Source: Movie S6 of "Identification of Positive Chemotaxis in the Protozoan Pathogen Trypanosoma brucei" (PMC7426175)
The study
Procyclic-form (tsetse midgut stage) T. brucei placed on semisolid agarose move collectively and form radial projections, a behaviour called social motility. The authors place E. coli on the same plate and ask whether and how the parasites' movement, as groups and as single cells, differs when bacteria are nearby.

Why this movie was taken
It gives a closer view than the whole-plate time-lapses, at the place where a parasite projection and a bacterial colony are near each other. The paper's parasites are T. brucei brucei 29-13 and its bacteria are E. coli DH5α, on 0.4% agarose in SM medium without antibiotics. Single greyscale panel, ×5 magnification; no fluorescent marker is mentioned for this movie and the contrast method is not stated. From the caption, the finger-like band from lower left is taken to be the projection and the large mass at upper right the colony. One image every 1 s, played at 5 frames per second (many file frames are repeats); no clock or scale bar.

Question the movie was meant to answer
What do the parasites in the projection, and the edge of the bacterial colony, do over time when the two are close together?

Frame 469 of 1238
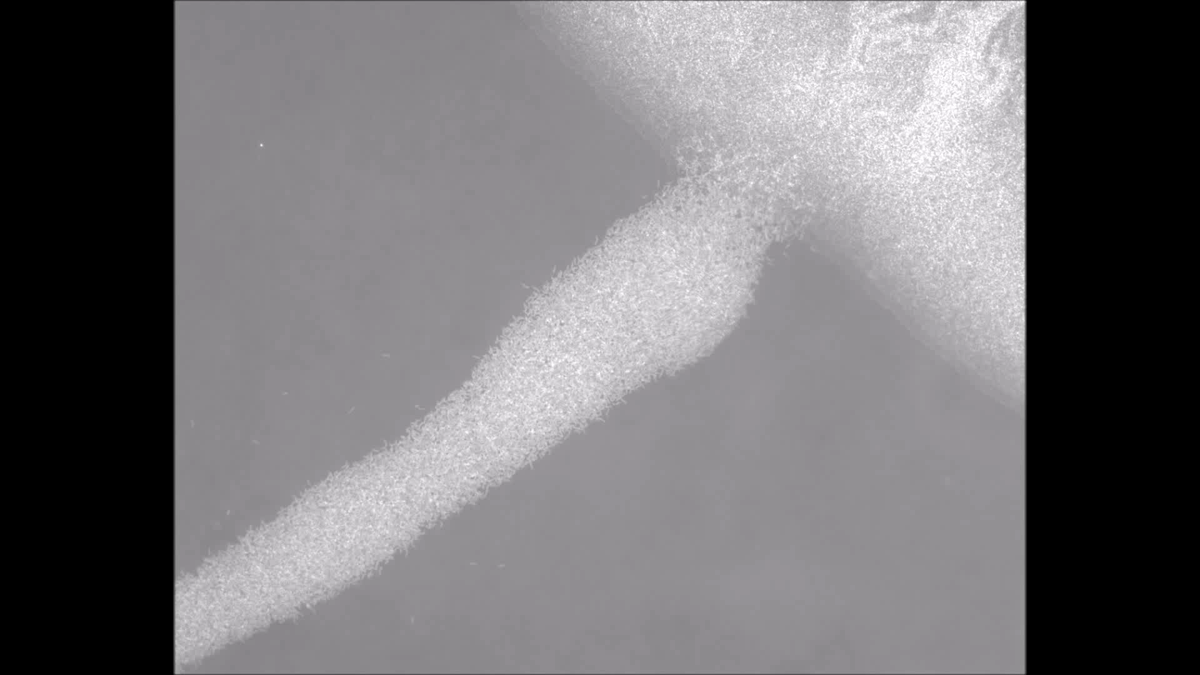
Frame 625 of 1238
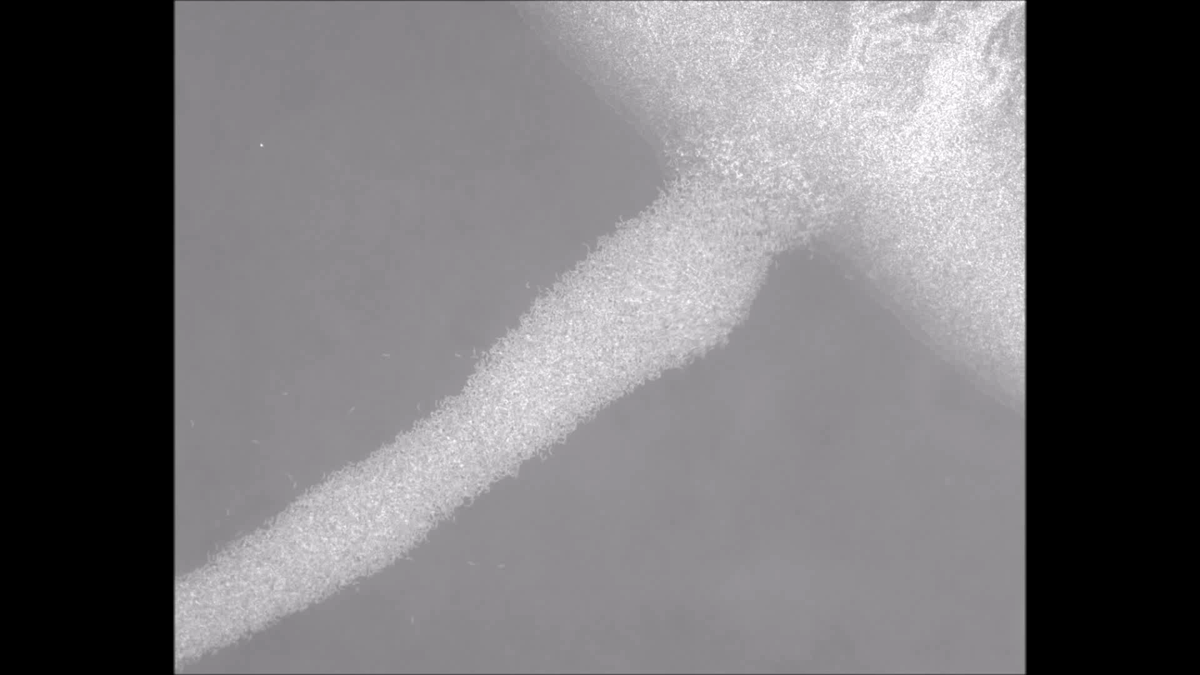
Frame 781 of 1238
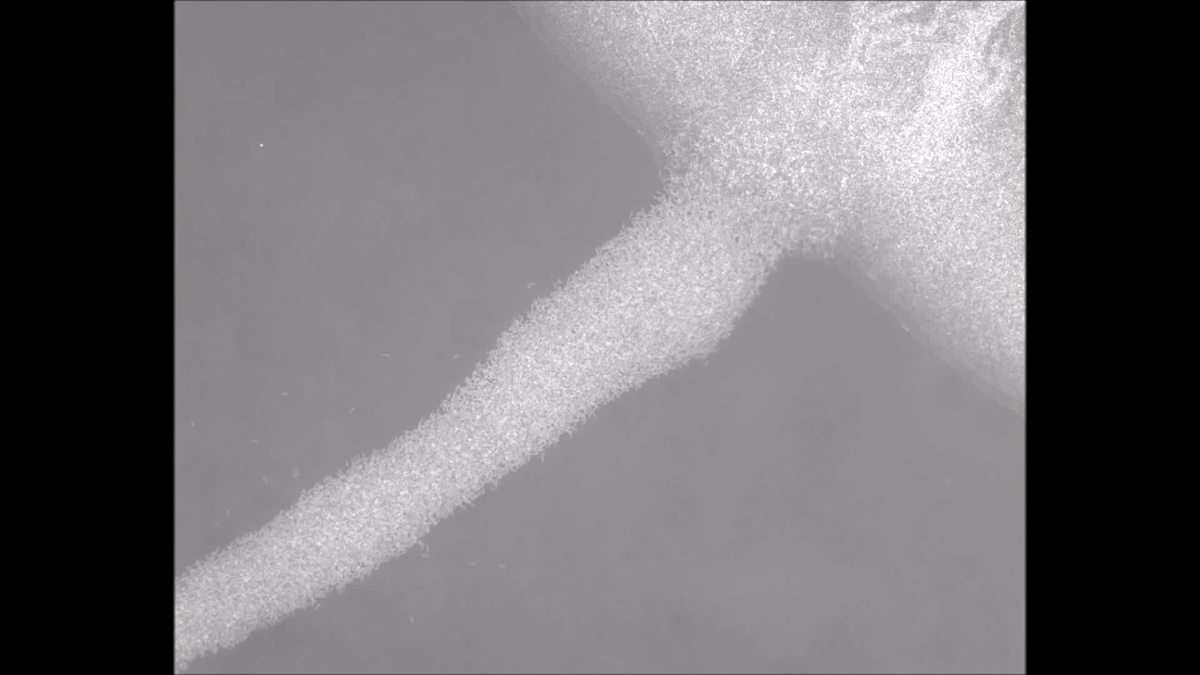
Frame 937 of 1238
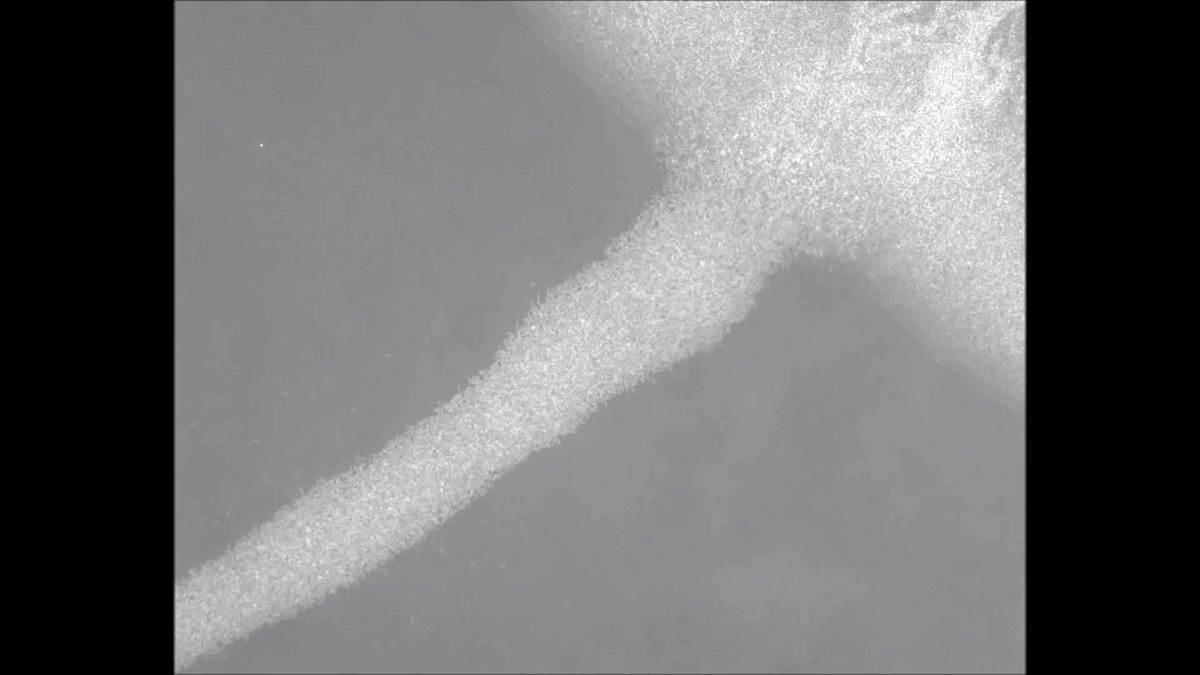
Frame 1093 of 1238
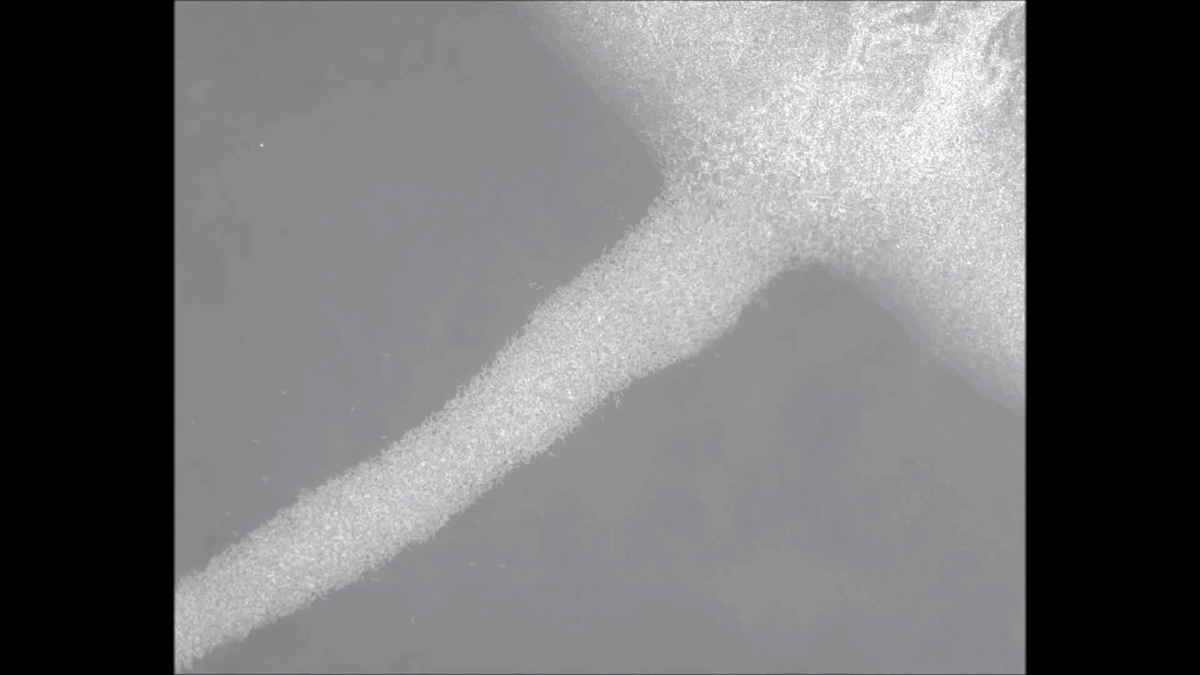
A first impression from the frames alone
Parasites switch from packed group to separate, motile cells at a boundary that stays near the rim. The band is fine-textured and crowded up to the colony rim. Beyond it the cells form a coarse, speckled, changing population that never rebuilds a compact front. The boundary stays near the rim for over two minutes although the zone beyond it keeps growing, so the transition looks tied to place rather than to time since contact. This suggests a collective-to-individual switch on entering the bacterial film, caused by a bacterial signal, a thicker film or loss of confinement. Optical overlap with bacteria could produce part of the coarse look.

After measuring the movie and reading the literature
Parasites loosen and spread into bacterial colony edge
In two movies, trypanosomes in a packed finger loosen and spread on meeting an E. coli colony; in one of them a speckled zone starts near the colony's edge, but nothing shows that the cells switch from group to solo swimming.

Not testable here: no labelled cells, film height, sterile pool or second x5 contact, so cause and mechanism stay open.

A finger of procyclic trypanosomes meets an E. coli colony. The first reader saw packed cells become separate and motile at a boundary near the rim, and proposed a collective-to-individual switch.

The change in appearance is real in this one event. With the static background removed, contrast 25 px inside the rim rises from 0.7 to about 7, against about 5 in the band. The front moves from 49 to 103 px inside the rim while peak contrast stays at 13-25 px. The zone is thus tied more to place than to the front. It is a gradient known only to about 20 px: the sigmoid fit is noisy and drifts, and the correlation threshold shifts from 4 to 20 px.

Several measurements go against the reader's wording. Grain size is the same on both sides, 2.1-2.2 px. The excess is bright speckle without wider dark gaps. After one second the zone keeps a correlation of about 0.5, the band 0.12-0.17. Close to the rim the fast fluctuation runs on, with a slow part added. Loosening starts before the band is inside. Separate cells cannot be resolved at x5.

The colony's starting texture also disappears where parasites arrive. By the end, 6 of 6 depth strips match the starting pattern less than the uninvaded strips do, for example 0.03 against 0.66 at 50-70 px. I infer that the speckle blends parasites with altered bacterial texture. Displacement of bacteria is not shown: parasites may hide them, there is one control region, and it changed too. The moving region widens from about 150 to 250-270 px, so spreading after leaving a confined finger needs no signal.

Movie S5, at x20, repeats the simple part: a loose fringe of distinct cells after contact, while the packed mass behind keeps its rate of change. It shows no rim-anchored boundary. Loosening is therefore 2 of 2 events, the boundary 1 of 2.

The source paper already says that individual parasites enter and spread out as they infiltrate; its tracking is at tips before impact. Published tracking finds cells in projections already individually motile within a fluid border, which weakens the idea of a switch.

Verdict: observation partly confirmed, spreading already in the paper, switch not shown. The small lead left is the loss of the bacterial texture, to be tested with two-colour labels, film height and a sterile pool.

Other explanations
1) Behavioural switch to independent motile cells, by bacterial signal (about 10%). For: distinct, spaced cells in the S5 fringe. Against: after f673 the fast fluctuation runs on across the rim (about 5-5.5 in the band, 5.7-6.2 at 4-28 px inside) and only then falls with depth; the pattern is slower inside; cells in projections already move individually in published tracking (PMC7987620).
2) Loss of lateral confinement or thicker film with no signal and no bacterial change (about 20%). For: fan wider than neck; published fluid border stops cells. Against: film height unmeasured; does not by itself explain the lost colony texture or the slow part.
3) Slower or more constrained parasites in the colony (about 10%). For: slower decorrelation in S6 and modestly in S5 (fringe at about 0.53 s: 0.24, 0.23 after contact; 0.15, 0.09 before); the paper finds constraint at tips before impact. Against: altered bacteria give the same signal; the S5 packed mass is unchanged (0.33-0.34).
4) Optical effects: overlap, hiding of the bacteria, or focus (about 10%). Overlap on an unchanged visible background is excluded as sole cause, since the temporal mean was removed and the fixed texture is lost. Hiding and focus are not excluded.

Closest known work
PMC7426175 (opened) is the nearest: same movie, already states individual entry and spreading after contact. Left as new: only the contrast zone anchored within about 20 px of the rim and the loss of the colony's fixed texture, each seen in 1 event.
PMC7987620 (opened, passages): cells in projections are a packed, individually motile monolayer held by a fluid border; no bacteria. It weakens 'group to individual'.
PMC2813273 (opened, passages): scouts leave the periphery and trypanosome groups merge; no bacterial layer.
PMC8807625 (opened, passages): attraction to alkali; bacterial attraction only by citation.
PMC6299137 (abstract only): flow erodes an interface between active and passive bacteria; an analogue in another organism.

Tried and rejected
Drift, lighting drift and repeated frames as causes. Larger grain: not found. Wider dark gaps between cells: not found. Curved global rim fit: 7.7 px residual, replaced by a local straight line. Sigmoid boundary alone: too noisy. Correlation threshold in the left strip: failed in 2 of 5 windows, attributed to band narrowing. Literature searches on swarms entering bacterial layers and on loss of confinement: no direct match.

